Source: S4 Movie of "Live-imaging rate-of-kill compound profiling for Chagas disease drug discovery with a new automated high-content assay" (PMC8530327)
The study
The authors build a live-imaging assay that follows the same population of host cells infected with the intracellular parasite Trypanosoma cruzi over several days of compound treatment, to profile how compounds act on the parasites over time.

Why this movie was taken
It is one of a set of movies of clinical compounds and a vehicle control; here the treatment is 3.3 nM posaconazole, a CYP51 inhibitor. Host cells are H9C2 cardiomyocytes with nucleus-restricted eGFP (green, host nuclei). Parasites are T. cruzi Silvio X10/7 expressing the far-red protein E2-Crimson (red). Host cells were infected for 24 h, washed, incubated for 6 h, then plated into wells containing compound. Single panel, 20x objective in an incubator-housed microscope, one image every 3 h. The printed clock runs from day 0, 0:00 to day 4, 3:00 (99 h). Scale bar 70 µm; field 0.37 x 0.31 mm. Host cytoplasm is not labelled.

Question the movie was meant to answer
What happens to the intracellular parasites and their host cells over time in the presence of posaconazole?

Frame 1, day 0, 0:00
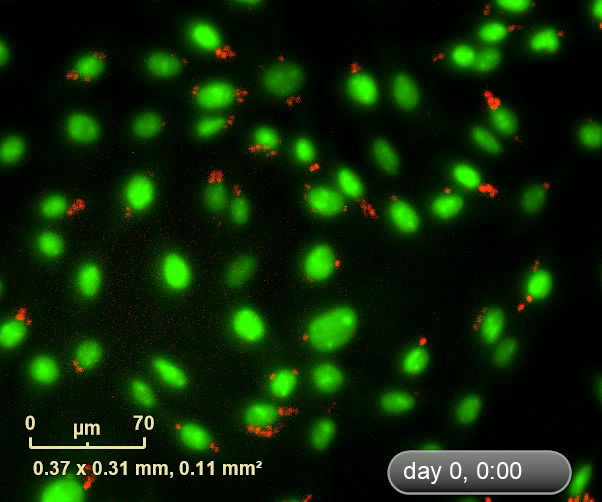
H9C2 cardiomyocytes are hosting *Trypanosoma cruzi* early in its intracellular cycle, about 30 h after first exposure to parasites. In this life cycle, trypomastigotes invade, escape the entry vacuole and become round amastigotes, which divide by binary fission in the cytosol. After several days they normally turn back into motile trypomastigotes and burst the host cell. Posaconazole blocks CYP51, the 14α-demethylase the parasite needs to make its membrane sterols. Existing sterol must probably be diluted or turned over before growth fails, so the experiment asks whether and how fast 3.3 nM stops or clears parasites, and whether host cells survive.

At this starting point the infection is widespread but light. E2-Crimson parasites lie in small clusters, often at the poles of host nuclei, while some nuclei have none nearby. This juxtanuclear position fits intracellular amastigotes, perhaps reflecting entry through lysosome-rich compartments that gather there; with the cytoplasm unlabelled, assigning parasites to particular cells is inferred. No cell is packed with parasites. The host population looks healthy: the eGFP nuclei are mostly smooth ovals without fragmentation, and their varied brightness probably reflects uneven reporter expression. The few unusually large nuclei may be polyploid. No drug effect can be judged yet; this is the baseline.

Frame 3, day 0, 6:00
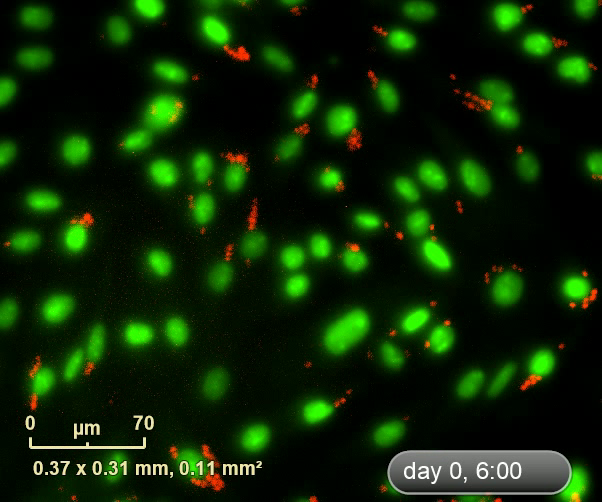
The host cells are still moving and probably dividing, carrying their parasites along, and the amastigotes have probably begun to multiply: E2-Crimson covers about 40–50% more of the field than at the start. Six hours of 3.3 nM posaconazole has cleared nothing visible. One well-infected cell seems to migrate roughly 50 µm with its amastigotes staying against the nucleus, which strengthens the reading that they are intracellular; the largest nucleus barely shifts. Nuclei in view rise from about 60 to about 70, and some lie in close pairs or trios, suggesting division, though cells also crossed the field edges. A broad, bright nucleus with parasites overlapping it may belong to a rounded, pre-mitotic cell. If infected hosts divide, their parasites would be shared between daughters, so load per cell could fall without killing.

E2-Crimson clusters are compact beside some nuclei and stretched into files beside others, probably shaped by the elongated host cytoplasm. Some of the gain could come from infected cells entering or from brighter parasites, so the rate of growth is uncertain. Persistence is expected this early, since existing sterols would buffer CYP51 inhibition.

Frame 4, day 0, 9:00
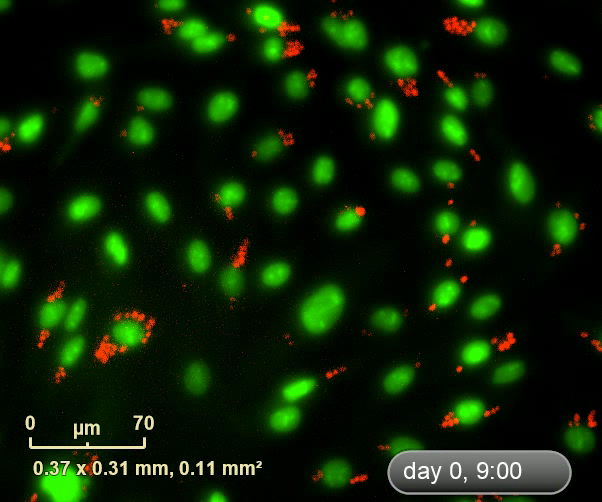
The infected monolayer keeps rearranging while its amastigotes multiply: E2-Crimson covers roughly twice its starting area after 9 h, although the number of hosts has changed little. The rise remains when the largest clusters are left out, so it is not just one heavily infected cell arriving. Silvio X10/7 doubles in about 20 h in Vero cells (PMC6057682), so incoming infected cells or brighter parasites probably add to true division. CYP51 inhibition has not stopped growth so far.

Several cells can be followed with reasonable confidence over the last three hours: one shifts roughly 40 µm with E2-Crimson clusters still at both nuclear poles, and another moves less and keeps its single elongated file. Their similar load is expected, since well under one division should occur in that time.

Load is now clearly uneven: one cell has parasites nearly encircling its nucleus, while many others have only a few. This probably reflects differences in initial invasion and early replication; because cells move so far between frames, the heavy cell need not have filled up here.

Hosts remain viable, with smooth nuclei and no obvious fragmentation. The broad nucleus overlain by parasites has left its place. A close pair with parasites on its outer sides could be its daughters, but I can't trace that. The nuclear count, about 65, shows no further rise.

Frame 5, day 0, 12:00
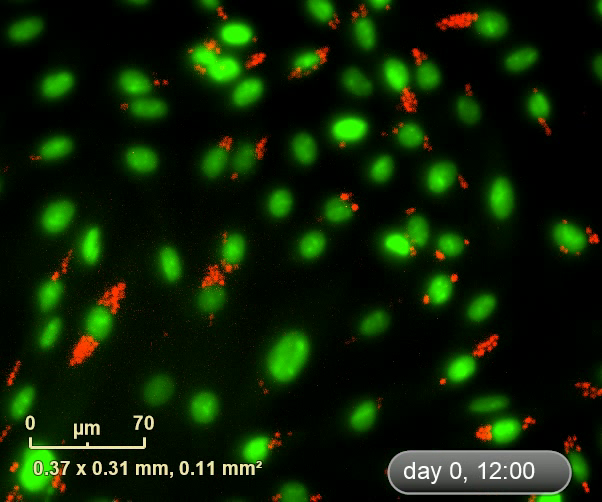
The amastigotes are still multiplying at 12 h of 3.3 nM posaconazole, with E2-Crimson covering more than twice its starting area, and their arrangement follows the shape of the host cell. The most heavily infected cell, whose parasites nearly encircled its nucleus, appears to have moved about 20 µm, and its E2-Crimson signal now sits in two dense masses at opposite nuclear poles. The host probably elongated as it migrated, squeezing the amastigotes into its tapered ends. Some replication may have added to these masses, but repacking alone could make them look larger.

Other clusters, including one beside a lower-load neighbour, look broader or denser, in keeping with the field-wide growth. One cell with a single compact bright parasite focus now shows two, through either division or separation of parasites that had overlapped. Neither case shows killing, and existing sterols probably still support the parasites.

The hosts remain motile and intact: even the very large nucleus, nearly stationary earlier, has moved roughly 35 µm, and no nuclear fragmentation is evident.

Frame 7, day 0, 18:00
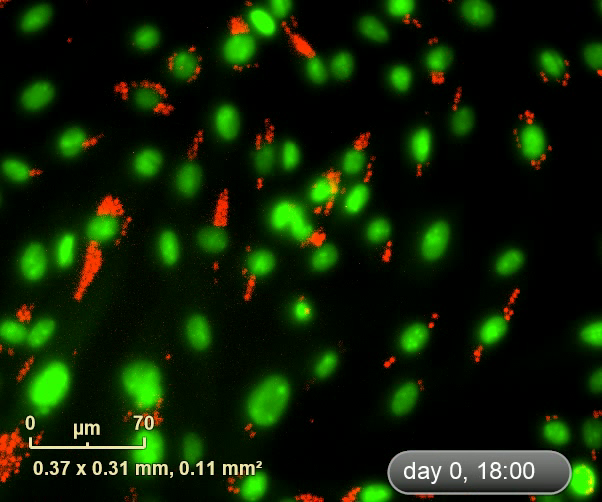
The amastigotes are probably still dividing at 18 h of 3.3 nM posaconazole. The heavily infected host has migrated nearly 60 µm, and its E2-Crimson signal now fills a broad cap at one nuclear pole, a tapered file about 35 µm long at the other, and a smaller string along the nucleus. A dim-nucleus host nearby also carries a denser wedge of parasites. Repacking could explain one such cell, but expansion in both favours replication over the earlier alternative of shape change alone. This fits delayed action: CYP51 inhibition blocks new sterol synthesis, while existing membranes probably still support growth. The drug could already be slowing division, which this well alone cannot show.

Load remains uneven, and many nuclei have few or no parasites nearby. The hosts stay motile and mostly intact. One small, bright, round nucleus with overlapping parasite signal may belong to a rounding or dying cell; a single appearance cannot distinguish these. Lobed bright nuclei could be dividing or overlapping.

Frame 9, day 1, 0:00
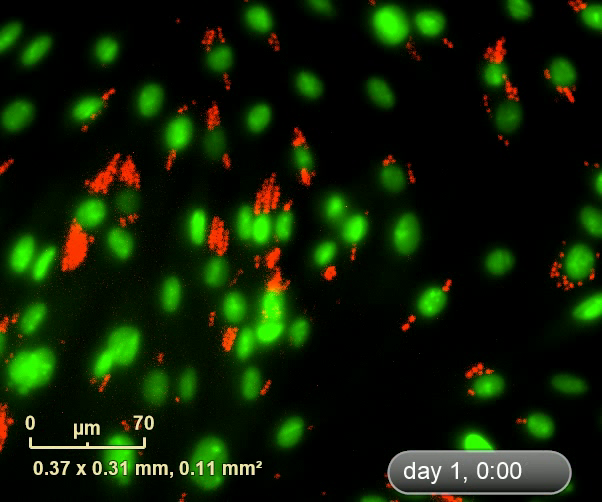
At 24 h of 3.3 nM posaconazole, the amastigotes are still accumulating across the infected population, so inhibition has not yet become arrest or clearance: E2-Crimson covers three to four times its starting area, with no more hosts in view. The heavily infected host has moved only about 10–15 µm, while the tapered parasite file at one nuclear pole has thickened into a dense block. Part of the mass at its other end belongs to a dim-nucleus host that has moved alongside. The dim-nucleus host with the wedge gives cleaner evidence: its narrow E2-Crimson wedge has broadened into several parallel rows, probably amastigotes multiplying within an elongated cytoplasm. Residual sterols remain a plausible explanation: in other work with this strain and other strains, posaconazole needed several rounds of parasite division to become lethal (PMC6057682).

Many hosts still carry only a few parasites. The small, bright, round nucleus has left no recognisable condensed remnant, which weakens the case for death without proving that the cell recovered. In the crowded centre, parasites overlapped a very bright nucleus and now cap stacked bright nuclei, which could reflect host division or simply overlapping cells.

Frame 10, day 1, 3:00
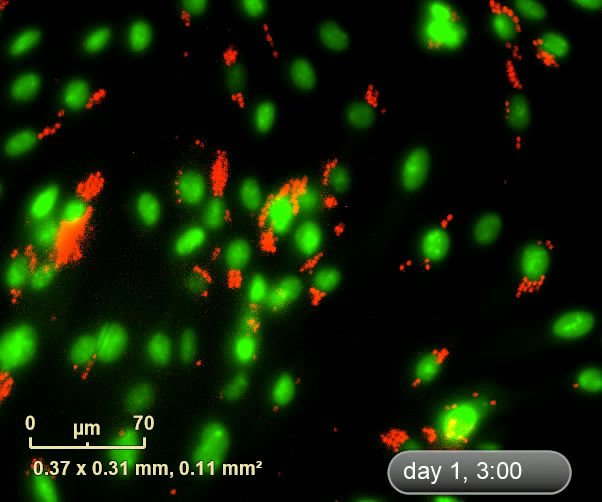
The infected hosts are still rearranging and perhaps cycling at 27 h of 3.3 nM posaconazole, and they are holding their amastigotes without visible clearance or lysis. In the heavily infected host, the dense parasite block has widened and now overlaps diffuse eGFP beside the nucleus. The cell has probably thickened or rounded, or a neighbour has slid under it; out-of-focus light would inflate the apparent load, so this is weak evidence for replication. The multi-row E2-Crimson block next to the crowded centre appears to have drawn into a narrow file, more consistent with host elongation than parasite loss.

Near the lower edge, a bright host has eGFP spreading beyond its nucleus and parasites lying over it. Nuclear envelope breakdown in mitosis would release the reporter this way, but damage could too. The stacked bright nuclei in the centre seem to have separated, which fits either daughters parting or cells uncrossing. Low-load hosts keep their small clusters, so any drug-induced arrest remains unproven.

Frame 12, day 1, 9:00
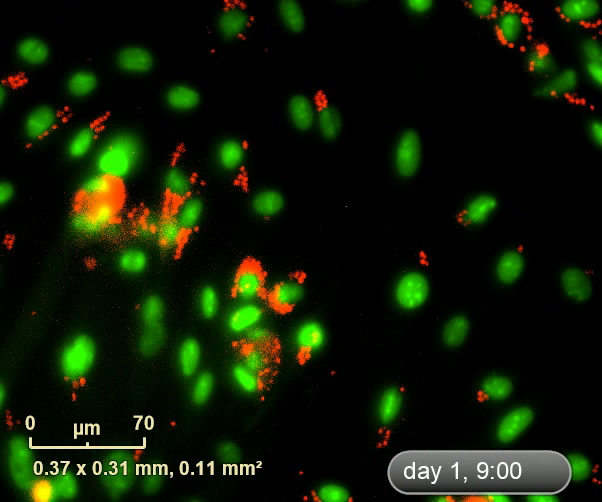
The most heavily infected host has contracted: its two polar amastigote masses, which had lain along a spindle-shaped cell, are now packed into a compact body about 30 µm across that overlaps blurred eGFP. Loss of spreading at high load could mean the host is failing, but mitotic rounding or overlap with neighbours would look similar. Grainy E2-Crimson around it may be parasites or debris released from a damaged cell, or simply out-of-focus signal. No swimming trypomastigotes can be identified.

In the crowded centre, two hosts now carry dense parasite crescents around their nuclei. Parasites may have been shared between daughters or multiplied separately; cell identity is uncertain. A diffuse parasite patch beneath them suggests another thickened or deteriorating host.

Most other nuclei remain smooth, and many hosts keep only small clusters. At 33 h, 3.3 nM posaconazole still shows no general clearance, and any host damage is confined to a few heavily loaded cells.

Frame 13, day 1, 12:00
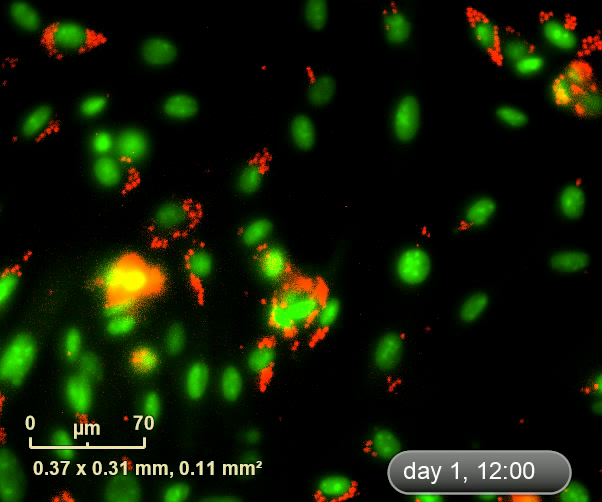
The most heavily infected host has probably stayed rounded and intact rather than bursting. What looks like the same cell, now about 50 µm away, is a compact body roughly 40 µm across in which intense E2-Crimson and eGFP overlap. A thick, rounded host stacks both signals and blurs them, so the brightness need not mean new parasites. Weakening adhesion, early death or mitotic rounding all remain possible. A smaller round body with both signals may be a dying infected cell, but I can't trace its origin.

Beside it, the dense parasite rows have apparently separated into a loose arc around a dim nucleus and a narrow file beside a second nucleus. Host overlap therefore probably inflated the earlier apparent load, and some of the "debris" was probably this neighbour's amastigotes.

In the crowded centre, a very bright, bar-shaped nucleus is ringed by parasites, consistent with mitosis or overlapping nuclei. At 36 h there is no clearance: E2-Crimson covers roughly four to six times its starting area, although blur from the thick bodies inflates this. Low-load hosts keep small clusters similar to those of the previous hours, so growth in them may already be slowing.

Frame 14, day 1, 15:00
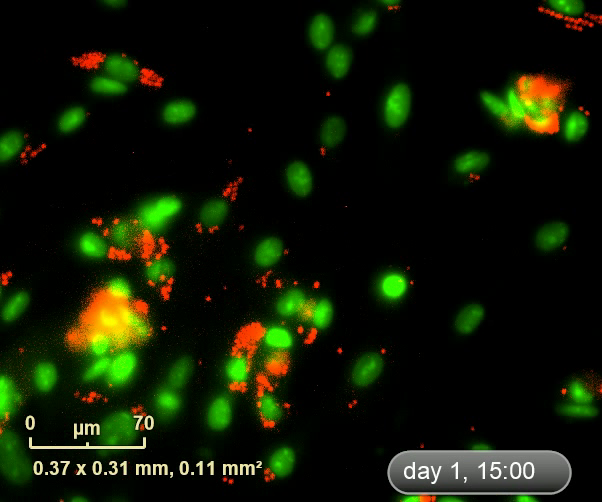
Heavily infected hosts are now rounding in more than one place, while lightly infected cells carry on with their amastigotes. The most loaded host remains a compact body but has spread to roughly 50 µm, with blurred E2-Crimson and eGFP and several nuclei against its edge. It may be deteriorating, or neighbours may be crowding over it; I see no clear rupture. A second loaded host, far from it, now forms a denser parasite mass pressed beside elongated nuclei.

In the crowded centre, the bar-shaped nucleus and its parasite ring have given way to two bright, separated nuclei with a dense parasite crescent between them. They could be daughters or uncrossed neighbours. A nearly parasite-free host has a nucleus that has turned smaller, rounder and brighter, suggesting mitotic rounding or early death, so rounding alone can't be attributed to parasite load.

One moderately infected host keeps its amastigotes, now on both sides of its nucleus. At 39 h, posaconazole still shows no general clearance.

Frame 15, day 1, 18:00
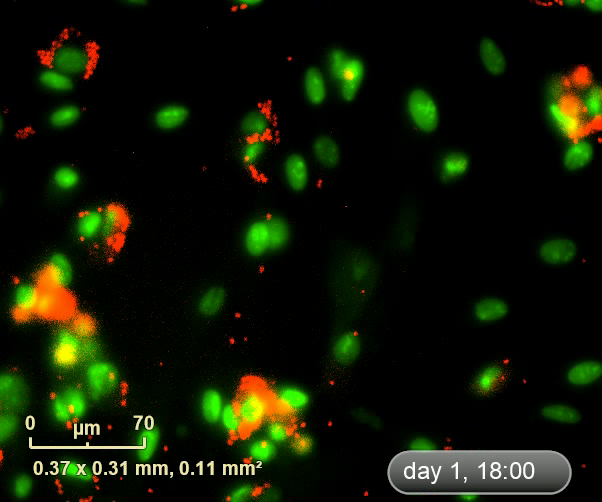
The heavily loaded hosts are drawing together into compact, multicellular clumps, and some of their cells are probably deteriorating. In the crowded centre, the separate nuclei and parasite crescents have collapsed into one dense mass overlapping several nuclei. The most loaded body has shifted about 40 µm, and smaller rounded bodies carrying E2-Crimson, eGFP or both now sit beside it. These could be fragments of a dying host or separate rounded cells, so my reading of it as a single intact host is now less secure. The neighbour's loose parasite arc has also tightened into a thick crescent. Stacking in rounded cells would intensify E2-Crimson without new replication.

By contrast, another infected host has opened its two polar clumps into a ring of individual amastigotes around its nucleus, keeping a broadly similar load. The bright, round, nearly parasite-free nucleus is gone. Faint, diffuse eGFP nearby could mean leakage from a dying cell or mitotic release, but I can't trace it. At 42 h, posaconazole has still cleared little.

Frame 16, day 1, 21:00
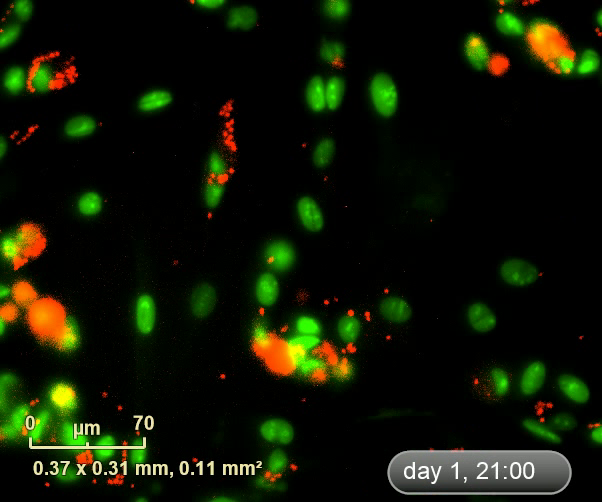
The most heavily loaded hosts are condensing into smooth, rounded bodies, and this now looks more like cell deterioration than spreading or mitosis. In three separate places E2-Crimson has packed into compact bodies about 25–35 µm long in which single amastigotes can't be resolved, with smaller parasite-bearing spheres beside two of them. These spheres could be blebs or fragments of dying hosts, or separate rounded cells. Blurring in thick cells also smooths the signal, so it doesn't show that the parasites have died. The central mass has partly separated from its bright nuclei, supporting a clump of several cells.

Moderately infected hosts still look adherent and keep resolvable amastigotes: one retains its parasite ring, while another has drawn its parasites into a file about 30 µm long, probably by elongating. Near a lightly infected nucleus, E2-Crimson remains dim and grainy, possibly degraded parasites but equally out-of-focus signal. At 45 h, damage tracks high load, while 3.3 nM posaconazole has produced no general clearance.

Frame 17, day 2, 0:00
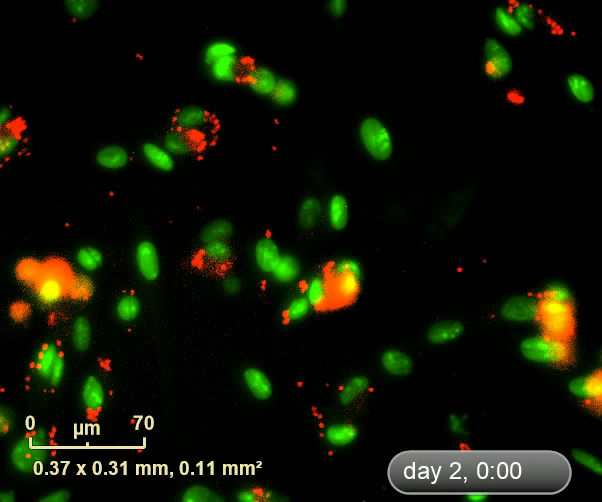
The parasite population has probably stopped expanding by 48 h: E2-Crimson has covered a steady area, four to six times the starting one, since about 36 h, while the heavily loaded hosts are probably still deteriorating. A plateau fits arrest as parasite sterols run down, but slow division balanced by loss, or parasites hidden by stacking in rounded hosts, would look the same. The most loaded body has changed from smooth to lobed and now contains a small, intense eGFP spot. That could be a condensing, dying nucleus, or a bright rounded cell that has joined the clump. In the crowded centre, the dense E2-Crimson mass has shifted about 50 µm and two bright nuclei have separated from its edge, so some of those cells were only neighbours. A third dense body has left its place, and a similar one now lies about 170 µm away. Detachment and drift could explain this, as could a different cell arriving.

Beside the departed body, the small parasite sphere now resembles a smaller, irregular cluster, weakening my fragment interpretation there. Moderately infected hosts remain spread, and one with two nuclei has amastigotes ringed around it, perhaps the former file rearranged. One dim, irregular eGFP nucleus suggests mitosis or fragmentation. Low-load clusters persist, with neither clearance nor obvious expansion.

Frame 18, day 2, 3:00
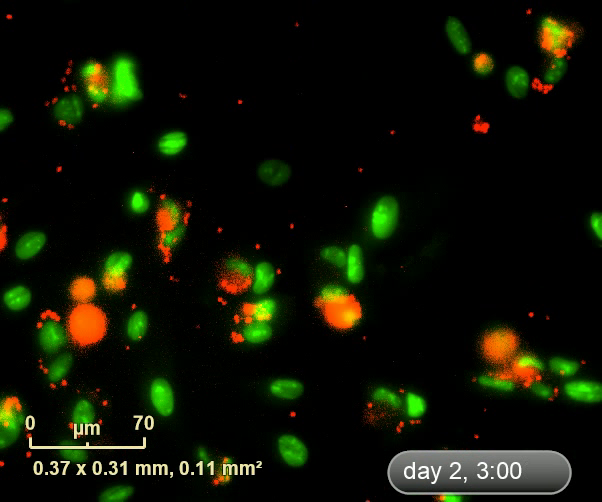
The most heavily loaded hosts are probably dying as parasite-filled bodies rather than bursting. The lobed clump has resolved into two smooth spheres, about 24 and 16 µm across, dense with E2-Crimson but with no distinct nucleus; the intense eGFP spot is gone from it. The nucleus may have broken down and leaked its reporter, or a bright neighbour may simply have left the clump: a small, bright nucleus now lies about 60 µm away. No spray of parasites surrounds the spheres. Toward the opposite side, another dense mass seems to have given way to a sphere beside a smeared parasite cluster, while the central mass has rounded with eGFP still at its edge. Such persistent rounding argues against mitosis.

Moderately infected hosts still hold resolvable amastigotes, but one beside the centre now shows grainy, diffuse E2-Crimson over a blurred nucleus, probably early rounding. Low-load clusters remain. At 51 h, parasites persist, and host damage need not reflect posaconazole killing.

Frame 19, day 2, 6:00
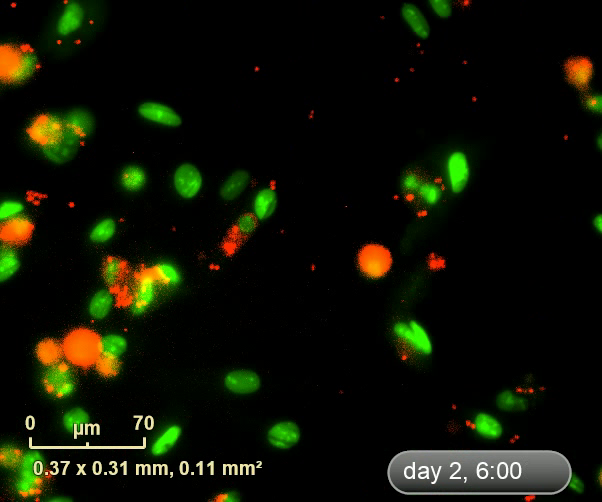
The parasite-filled host bodies persist as rounded, probably dying cells, still without bursting. The paired spheres keep their diameters of about 24 and 16 µm, although the smaller has swung around the larger, and another infected cell appears to have joined them. The central mass has probably completed its rounding: a smooth, isolated sphere about 21 µm across, without its former eGFP cap, lies some 35–40 µm away. It could instead be the sphere that has left the lower group, so detachment and drift are probably moving these bodies. Their retained E2-Crimson shows that protein remains, not that parasites are alive.

I predicted rounding for the blurred host beside the centre, but it now looks elongated, with grainy parasites packed on one side of a small, dim, round nucleus. That fits nuclear shrinkage, though its identity is inferred. About 40 nuclei remain in view against 65 at 9 h, suggesting host loss or emigration. Small parasite clusters persist beside smooth nuclei, so 54 h has brought no general clearance.

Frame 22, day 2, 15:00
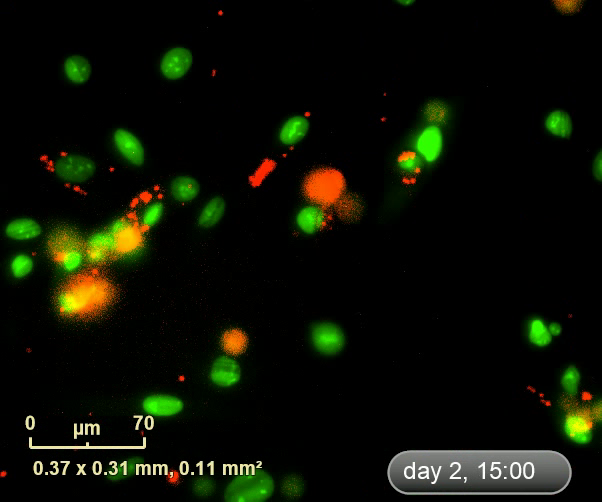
At 63 h, parasites have begun to decline across the field: E2-Crimson covers about a fifth to a quarter less area than at 54 h, the first clear drop from its plateau. The dying, parasite-filled hosts are still losing integrity, while amastigotes persist in cells that look viable. The larger paired sphere lost its smooth outline, becoming a lobed E2-Crimson mass before a broader, blurred body with eGFP occupied that area. It may have broken up or merged with neighbours, but no spray of parasites marks a burst. The isolated sphere moved back and forth tens of micrometres without emptying, so neighbours or fluid are probably moving it.

An apparently failing host near the left edge now proves to have been a rounded body lying over an intact, large-nucleus cell, which still carries resolvable amastigotes. Beside the centre, the grainy file has tightened to about 20 µm and its dim nucleus is gone; the parasites may be in a dying remnant or a neighbour's process.

Nuclei in view have fallen to about 30, and more now lack nearby parasites. Killing by the drug could explain the decline, but so could detachment or migration of infected hosts.

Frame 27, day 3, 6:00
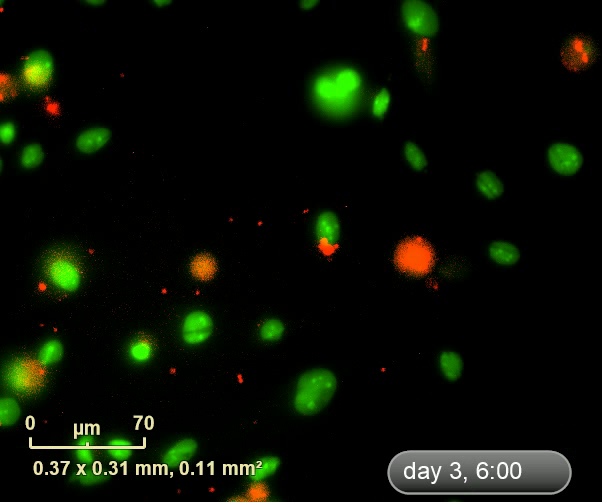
By 78 h, parasites are becoming scarce in the surviving hosts: E2-Crimson covers about half the area it did at 63 h, and most of the roughly 30 smooth nuclei lack a cluster nearby. This fits gradual clearance as CYP51 inhibition disturbs parasite sterols, but part of the infected group beside the left edge has moved out of view, which exaggerates the decline. The better evidence is the bright host whose diffuse eGFP tail lets me follow it: its parasite clumps have dwindled to one short streak in a faint, grainy haze, perhaps parasites breaking down, unless a companion cell took some away.

The compact file beside the centre also shrinks, from about 20 to 12 µm long with some 40% less area. It stays close to the same smooth nucleus for hours, so it probably belongs to a viable host, not the dying remnant I considered. Clearance is incomplete but seems to be under way within adherent cells.

Two dying-host spheres stay in view: the isolated one, and a smaller one first seen beside a smooth nucleus, which I can't trace to the earlier pair. They drift 50–70 µm and keep diameters near 25 and 17 µm, the smaller dimming only slightly, so persistent fluorescence can't show parasite survival. A thick, bilobed eGFP body without evident parasites could be mitotic, dying or overlapping cells.

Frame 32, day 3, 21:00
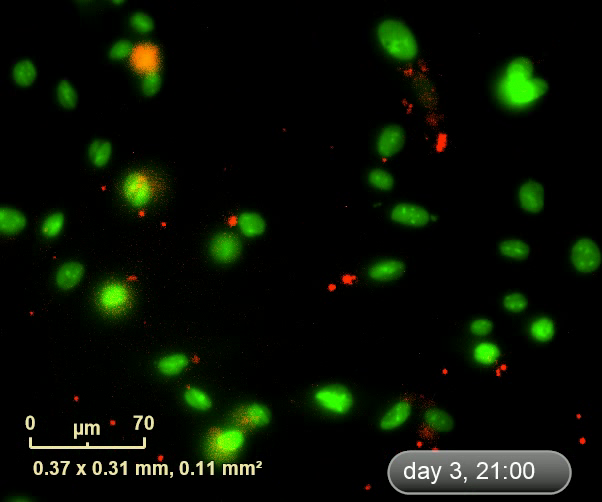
By 93 h the dead-host bodies are disappearing, but some adherent hosts still carry amastigotes, so clearance remains incomplete. E2-Crimson now covers about half the area it did at 78 h, close to its starting level. The smaller parasite-filled sphere faded to a faint haze, or drifted away, within about three hours. The larger one stayed bright until 84 h and was gone by 87 h, when a cluster of separate E2-Crimson spots appeared roughly 40 µm away and then thinned out. Late rupture would explain this, though the sphere may have washed away while another infected cell arrived.

Beside the centre, one host's 12 µm parasite clump split early into pieces of about 9 and 6 µm that stayed near its smooth nucleus. Together they have lost about a fifth of their area since splitting, so these parasites persist but are shrinking rather than regrowing. Beneath the host with the eGFP tail, spots now stretch about 50 µm after passing through a speckled round body; this weakens my reading of dwindling there, although a second infected cell may have joined it.

Roughly 33 nuclei are in view, slightly more than at 78 h, so host loss has stopped and survivors may be dividing or moving in. Grainy E2-Crimson over several blurred nuclei could be degrading parasites or simply out of focus.

